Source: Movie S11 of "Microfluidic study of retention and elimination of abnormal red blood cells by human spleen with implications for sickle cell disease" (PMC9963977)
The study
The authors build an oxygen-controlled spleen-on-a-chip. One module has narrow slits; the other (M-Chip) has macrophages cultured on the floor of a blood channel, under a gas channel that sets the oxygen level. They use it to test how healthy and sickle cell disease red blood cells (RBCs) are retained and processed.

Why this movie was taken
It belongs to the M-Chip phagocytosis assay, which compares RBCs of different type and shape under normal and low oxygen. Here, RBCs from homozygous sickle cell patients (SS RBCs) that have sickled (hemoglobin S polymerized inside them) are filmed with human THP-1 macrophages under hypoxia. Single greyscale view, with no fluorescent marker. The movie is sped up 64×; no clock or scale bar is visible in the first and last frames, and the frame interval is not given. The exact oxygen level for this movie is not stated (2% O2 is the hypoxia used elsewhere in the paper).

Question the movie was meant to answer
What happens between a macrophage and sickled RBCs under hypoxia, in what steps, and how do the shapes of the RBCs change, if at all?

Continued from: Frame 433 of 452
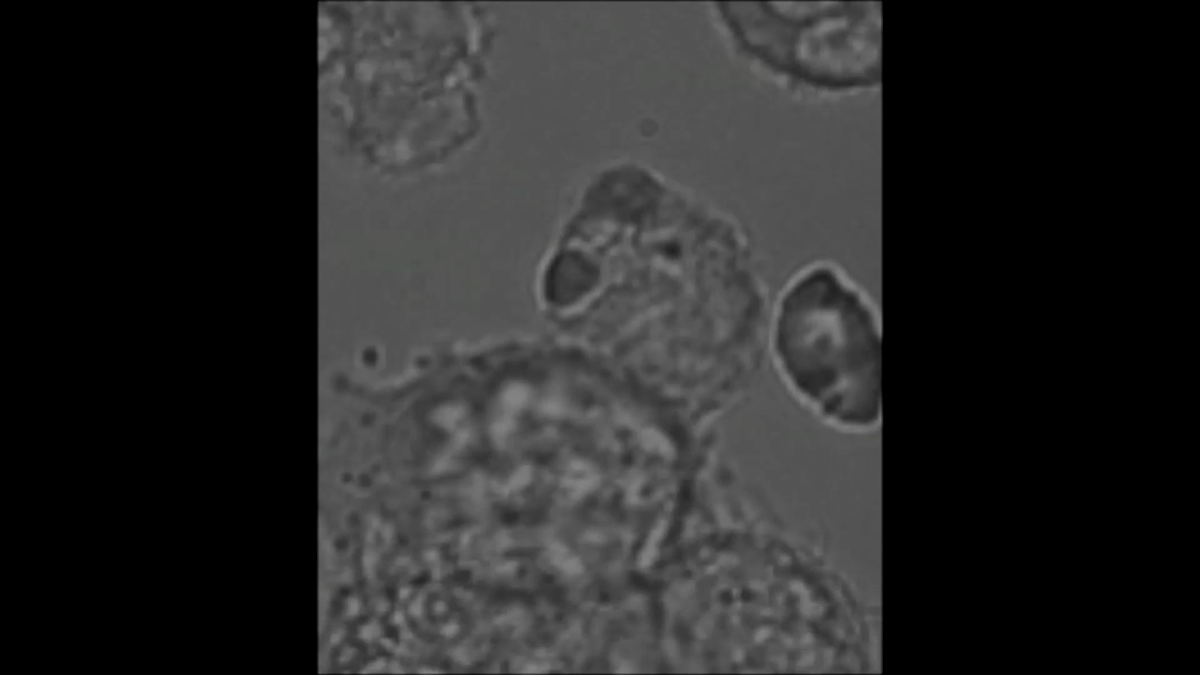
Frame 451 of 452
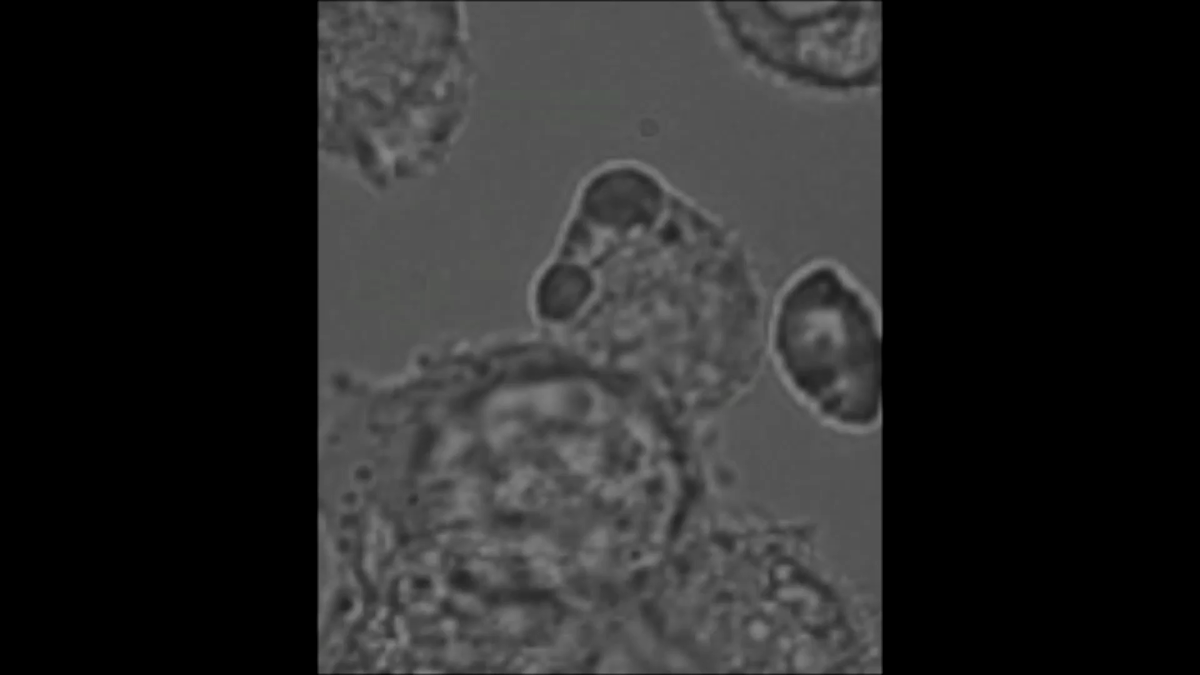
The macrophage lobe ends the movie holding the sickled RBC as two dense, rounded bodies, with no spindle form left. The cap portion sharpens early from a mottled mass into a smooth oval, and the lower one rounds up and shifts slightly away from it. The larger covers about 1.8 times the projected area of the smaller, and together they match the spindle's outline when it lay free on the lobe, so most of the RBC is probably in these two bodies. The small dense granule persists beside the cap body, perhaps a minor fragment. The free plump RBC hardly changes, so a field-wide focus shift explains this poorly, though the cap body may itself have moved into focus. The lobe's margin bulges over each body and dips between them, as expected if cortical tension pulls membrane tightly around two firm contents. Fragmentation is favoured, but a small dark patch along the margin leaves a thin link possible. Both bodies stay dense, so large hemoglobin loss or advanced digestion is not shown; whether hemoglobin S has depolymerized remains unknown.

In the large macrophage, separate pale areas gradually join into an elongated clear compartment, probably merging vacuoles, and the border cleft lengthens and curves. The neighbouring macrophage draws in its lamella to a narrower, granular end, so that protrusion was transient and captured nothing visible.

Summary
THP-1 macrophages capture stiff, deoxygenated SS RBCs by adhesion, then engulf one of them with membrane that is probably driven by actin. Times are frame numbers, because the movie gives no interval.

At frame 1, one spindle-shaped RBC lies on a macrophage lobe and one pointed RBC sits in a cleft between macrophages. (The lobe may be a separate, smaller macrophage, because a border with the large one shows at times.) Free cells repeatedly cross from one side, so flow probably tests every bond. Both RBCs stay attached and keep their shape through frame 71. The cleft RBC then works loose from about 85 and is carried off over the large macrophage at 98–99, without a cup forming. The lobe broadens its contact with the spindle by 145, and the RBC settles into a shallow seat by 166. A cup rises around it by 197. The cup is remodelled through 228–335, with a granular knob above the RBC, and cap and lobe merge by 372. Internalization is probable by 395.

The spindle form is lost as uptake finishes. The RBC is drawn into a compact body plus a dark arc that branches into the cap (376–395), looks like a dumbbell at 413, and ends as two dense, rounded bodies and a small granule (451). A plump, less distorted RBC parks beside the lobe from about frame 71 and is never engulfed.

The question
The movie answers partly. The steps of uptake are fairly clear: adhesion (from frame 1), which fails for one RBC at 98–99; broad contact (145–166); cup formation (197); slow cup remodelling (228–372); and probable internalization (395). One focal plane cannot prove phagosome closure.

The RBC's shape also changes. It stays elongated and tapered while adherent and through much of engulfment, becomes a wedge by about 360–372, is drawn out and rounds up by 395, and is resolved as two dense bodies from 413. These two bodies together cover about the projected area of the original spindle. The movie favours fragmentation, but does not show whether a thin link remains or whether hemoglobin S depolymerizes. Advanced digestion is not shown: the fading of the engulfed RBC around 402–412 is a focus shift that the free RBC shares. With one engulfed RBC and no matched normoxic control, the effect of hypoxia cannot be judged.

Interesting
1. The engulfed RBC ends as two dense, rounded bodies (413–451). In the paper's Movie S15, an internalized sickled RBC likewise buds rounded, dense lobes, but there after reoxygenation, while an RBC beside it loses its spikes. In Movie S13, an engulfed angular RBC (type II) stays angular and irregular for long. So rounding here may mean that the RBC softened inside the macrophage, or that the cup pinched it. Macrophages constrict targets strongly enough to make soft particles dumbbell-shaped, and this sometimes ends in partial eating or release (PMC8585483). Two large portions are quite certain; separation is only favoured. Confocal z-stacks with a labelled RBC membrane, a phagosome marker and a polymer-sensitive readout would test this.

2. The lobe engulfs the spindle but leaves the plump RBC beside it unwrapped for nearly 380 frames, and the cleft RBC escapes after being held for over 90. This could reflect differences in contact area, in surface ligands such as phosphatidylserine or bound IgG, or in stiffness, or a lobe already occupied. In a related THP-1 adhesion assay the RBCs were coated with IgG beforehand (PMC10752522); whether that applies here is not stated. Confidence in selectivity is low, with one cell of each kind. Many paired encounters, with annexin V and IgG staining and receptor blockade, could separate these.

3. The cup stalls while a bubbly knob rises and retracts (264–335). A long, stiff target may make closure difficult, or the knob may be a bleb. In Movie S10, a non-sickled SS disc folds as it is taken up and ends as a single round, pale body, which suggests that deformability helps. The remodelling is clear; its cause is a guess. Live F-actin imaging and rigidified versus deformable RBCs of matched shape would test it.

